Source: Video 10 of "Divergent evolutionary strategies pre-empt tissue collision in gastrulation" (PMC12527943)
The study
The authors compare early embryos of several fly species, including the fruit fly Drosophila melanogaster and the midge Chironomus riparius, by live imaging and perturbation. They ask how neighbouring tissues that change shape at the same time affect each other mechanically.

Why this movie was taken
It is a close-up of cell division in the head epithelium of living C. riparius embryos, in mitotic domain 2 (MD2), a group of dividing cells just in front of the head-trunk boundary. No gene was perturbed; embryos were injected with the markers. LifeAct-mCherry, shown in green, labels actin and so cell outlines; Sqh-eGFP, shown in magenta, labels myosin II, including the cytokinetic ring. Images are sum projections. Two panels side by side each follow one representative cell, marked by a pale outline. Scale bar 5 µm. No clock is printed; the methods give 90 s between stacks for C. riparius live imaging, but the interval is not stated for this movie.

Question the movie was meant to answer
How does the outline of each marked cell change as it divides, and how is its cytokinetic ring oriented relative to the tissue surface?

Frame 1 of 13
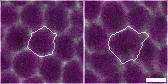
These cells belong to the head epithelium of a *Chironomus* embryo, a single layer of cells joined at their edges. In fly embryos generally, cells of a mitotic domain enter division nearly together. Each rounds up as its actomyosin cortex stiffens, then the spindle sets where myosin II and actin assemble the cytokinetic ring.

Ring orientation is what the movie probes, because it decides how much surface the division needs. A spindle lying in the plane gives a ring upright to the surface, seen edge-on as a bar pinching the cell into side-by-side daughters that spread and push on neighbours. A spindle pointing inward gives a ring parallel to the surface, seen face-on as a circle, with one daughter placed below and less demand for area.

Neither marked cell has begun cytokinesis. Sqh is diffuse, with no ring or equatorial band, and LifeAct is strongest at the borders and corners where cells meet. Both cells are still angular and fitted to their neighbours, about 7 µm across in one and 9–10 µm in the other, so neither has clearly rounded. The larger may already be expanding toward mitosis, or may simply be a bigger cell; without a chromosome marker, the exact stage is uncertain.

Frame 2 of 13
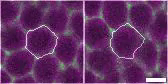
The two cells are converging on a similar size and a more compact shape, which fits early mitotic rounding. The smaller cell widens from about 7.5 to 8.3 µm. The larger one draws in its pointed corners and shrinks from roughly 9–10 to just under 9 µm, so the earlier idea that it was already expanding toward mitosis is not supported here.

Rounding probably comes from a cortex growing evenly tense while internal pressure rises. A cell that starts narrow at the surface would then bulge outward, whereas one with stretched corners would pull them in. Several neighbours also look rounder, and LifeAct stands out more where three cells meet, perhaps because rounding cells part slightly at those corners. Neighbour pushing or a noisy outline could explain part of the change.

Sqh remains diffuse, with neither a bar nor a circle, so myosin has not yet assembled a ring and the division plane cannot be read.

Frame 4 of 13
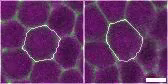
Both marked cells are now probably entering mitosis, and their outlines in the tissue plane are expanding. The smaller cell widens steadily from about 8 to 9.5 µm. The other lengthens from about 9 to 10.5 µm while its width changes little, becoming slightly oval.

Sqh also loses the darker centre it had in most cells, first in the larger marked cell and then in the smaller. Myosin II is usually kept out of the nucleus, so this probably reports the nuclear envelope becoming permeable. A neighbour of the smaller cell still has a dark centre, so division is not perfectly synchronous; a shift in imaging depth could mimic part of this.

Borders thin to fine LifeAct lines as several neighbours enlarge too, so the cells now press together, weakening my idea that rounding pulls corners apart. Rising internal pressure probably drives the expansion against a confining sheet, keeping outlines polygonal. Sqh forms no ring yet, and the oval shape alone does not reveal spindle direction.

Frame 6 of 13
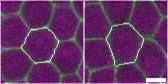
Both marked cells have probably reached a mitotic plateau, with their neighbours catching up. Their surface outlines have almost stopped expanding: the smaller stays near 9.5 µm across and the larger near 9.5 by 11 µm.

The neighbours that still had darker centres now show Sqh throughout, consistent with their nuclear envelopes also becoming permeable. So this patch is now more nearly synchronous, and the earlier lag was short.

The larger marked cell's bulging side flattens as the neighbour beside it swells and fills with Sqh. A curved border suggests unequal pressure across it, so the marked cell may have bulged into a softer, later neighbour, then met matching resistance once that cell rounded too. Sharper LifeAct borders and straighter edges fit cells pressing evenly into a tight polygonal sheet, though better focus may contribute.

Sqh still forms neither bar nor circle. The cells may be in prometaphase or metaphase, before ring assembly, but without a spindle or chromosome marker that remains a guess.

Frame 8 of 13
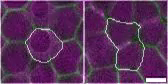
The two marked cells now enter cytokinesis together but on different axes. The larger divides within the tissue plane: it first stretches from about 11.5 to 13 µm along its long axis, probably as anaphase moves its poles apart, then reaches 15 µm and pinches one frame later. Its footprint grows by a quarter, from about 71 to 89 µm², so it must push neighbours aside. Sqh and LifeAct together form a bar across the indented waist, a ring seen edge-on. The bar starts at a sharp notch on one side but stops about 2 µm short of the outline on the other, beside a strip poor in Sqh, so the ring may be off-centre or ingression uneven. Sqh streaks nearby suggest that neighbours are dividing too.

The smaller cell keeps a compact outline, and its area peaks at about 65 µm² before falling to 58. Inside it, a rounded area about 5 µm wide is bordered by a paler band of Sqh, clearest on one side and also richer in LifeAct. This is probably a ring seen face-on, constricting parallel to the surface, which would place one daughter below the other. A re-forming nucleus is less likely, since the enclosed area holds as much Sqh as neighbouring cytoplasm.

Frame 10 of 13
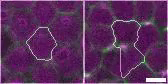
Both marked cells are completing ring constriction, and both footprints now shrink, though from very different sizes. In the smaller cell, the face-on Sqh ring closes to an off-centre spot about 2 µm wide, then fades. This supports a ring parallel to the surface and weakens the nucleus alternative. Its outline narrows from about 9.5 to 7.7 µm (58 to 44 µm²) with no visible cleft, as expected if one daughter stays at the surface while the other lies below, though relaxing mitotic pressure may contribute. Neighbours show similar Sqh spots, some one frame later, so this orientation appears shared locally. LifeAct borders there also blur, perhaps as actin is redistributed or the cells shift in depth.

In the larger cell, the waist tightens from about 5.5 to 3.5 µm. The pair lengthens only slightly more, to about 15.5 µm, then eases just below 15, so poleward stretching is essentially over. Its footprint falls from 89 to about 74 µm², still 1.7 times the other cell's. LifeAct brightens along the ring, and the Sqh bar shortens to a compact focus beside the notch where it was anchored, supporting uneven ingression. One daughter tapers between its neighbours, probably as they squeeze it, although the traced edge there may be approximate. Bright LifeAct–Sqh foci nearby may be neighbours' furrows.

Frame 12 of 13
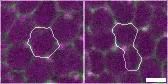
Both cells have nearly finished dividing, and the ring machinery is being reduced while the daughters settle into the sheet. In the larger cell, the neck closes to just under 2 µm and then reopens slightly to about 2.5 µm. The Sqh focus stays at the same notch and dims only modestly, probably as the ring ends in a midbody. LifeAct still crosses the neck as a band, weaker by the second step, which could be the closing ring or a first border between the daughters. The pair shortens from about 15 to 13 µm, mostly in the second step, and its footprint drops from 74 to about 54 µm², as probably happens when spindle elongation ends and cortical tension pulls the daughters together. The lower daughter's pointed tip becomes blunt, so neighbour squeezing was either transient or partly an uncertain outline.

The smaller cell now has no ring and stays about 8 µm across (44 to 46 µm²), settling into a regular hexagon without a cleft. This supports one daughter remaining at the surface, although the deeper sister cannot be seen. Neighbours' closing Sqh spots give way to foci near cell borders, suggesting that ring remnants move to junctions, though they could be new junctional myosin.

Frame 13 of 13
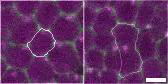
The daughters are now settling back into the sheet. The in-plane pair refills its waist: the neck widens from about 2.5 to 4 µm and the lower daughter broadens to about 5 µm. The Sqh focus has hardly moved; it now lies inside the joint outline because the traced border has moved outward past it, leaving a second focus on that border. This would fit daughters spreading around a midbody remnant, though retracing of the outline could contribute. The LifeAct band across the neck is no longer distinct, so the new junction is either immature or unresolved, and incomplete separation cannot be excluded. The pair stays about 13 µm long, so the earlier shortening largely holds. The two daughters together cover about 62 µm², close to the 60 µm² their mother covered at the start.

The other cell shrinks from about 8 to 7 µm, or 46 to 34 µm², slightly below its starting 40 µm², still without a cleft. That is consistent with an unseen daughter below. By this stage neither division has a clear lasting cost in surface area, so the orientations differ mainly in the temporary expansion during cytokinesis. LifeAct sharpens along borders around this cell, and Sqh persists at junctions, probably as interphase contacts are rebuilt.

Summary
The head epithelium is a tightly packed sheet, so each dividing cell takes surface area from its neighbours unless one daughter goes inward. In *Drosophila*, mitotic cells more than double their apical area by anaphase (PMC12527948). Times assume 90 s per frame, the interval on the clock of a companion movie of this tissue but not stated here. From frames 1 to 4 (0–4.5 min), Sqh loses its dark centre cell by cell, probably as nuclear envelopes open. The smaller marked cell grows from about 40 to 63 µm²; the larger, after pulling in its corners, goes from 60 to 70 µm² and becomes slightly oval. Both plateau by frame 6 (7.5 min), pressed polygonal by neighbours that are swelling too.

Around frame 8 (10.5 min), myosin rings appear in both cells, on different axes. The larger cell stretches to about 15 µm, pinches within the plane and peaks at 89 µm². The smaller has already peaked at 65 µm² and shrinks around a face-on ring, which closes to a spot and fades by frame 10 (13.5 min). By frame 13 (18 min), the in-plane pair together covers about 62 µm², and the other cell 34 µm².

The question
The smaller cell expands, stays compact and then shrinks to about its starting width, without a cleft. Its ring appears face-on in frame 8 and closes by frame 10, so it lies roughly parallel to the surface. The larger cell expands, elongates and pinches into a two-lobed outline. Its ring is an edge-on bar in frame 8 and a focus at the narrowed waist in frame 10, so it stands upright to the surface. The orientations differ most during cytokinesis, when the in-plane cell is about 1.5 times its starting area and the other is already shrinking; afterwards both return near or below their starting areas.

The movie answers clearly for outlines and well for ring orientation. It answers only partly for daughter placement: the sum projection hides the deeper daughter, and the LifeAct band between the in-plane pair is no longer distinct in the last frame. Two chosen cells cannot show how common each orientation is.

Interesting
First, orientation may be coordinated locally. Several neighbours of the smaller cell show face-on Sqh spots (frames 9–10), while streaks near the larger cell suggest upright rings. Supplementary Video 9 fits this: its authors mark more than ten cells of each class at once in adjoining zones, with the in-plane zone nearer the trunk. A shared polarity cue or local crowding could align spindles. I am fairly sure of the pattern and unsure of the cause; mapping spindles in 3D across MD2, then disturbing Inscuteable–Pins–Mud or tissue tension, would test it.

Second, the furrows seem to close off-centre. The in-plane bar stays beside one notch while its other end draws in, and the face-on ring also closes off-centre. Uneven junctional anchorage or neighbour resistance could cause this. My confidence is moderate; E-cadherin imaging and laser cuts beside the ring would test it.

Third, Sqh foci lie at junctions late (frames 12–13). They could be ring or midbody remnants, or new myosin rebuilding contacts; the in-plane cell's focus stays where its ring closed, favouring a remnant there. My confidence is low for the others; photoconverting ring myosin alongside a midbody marker would separate these.

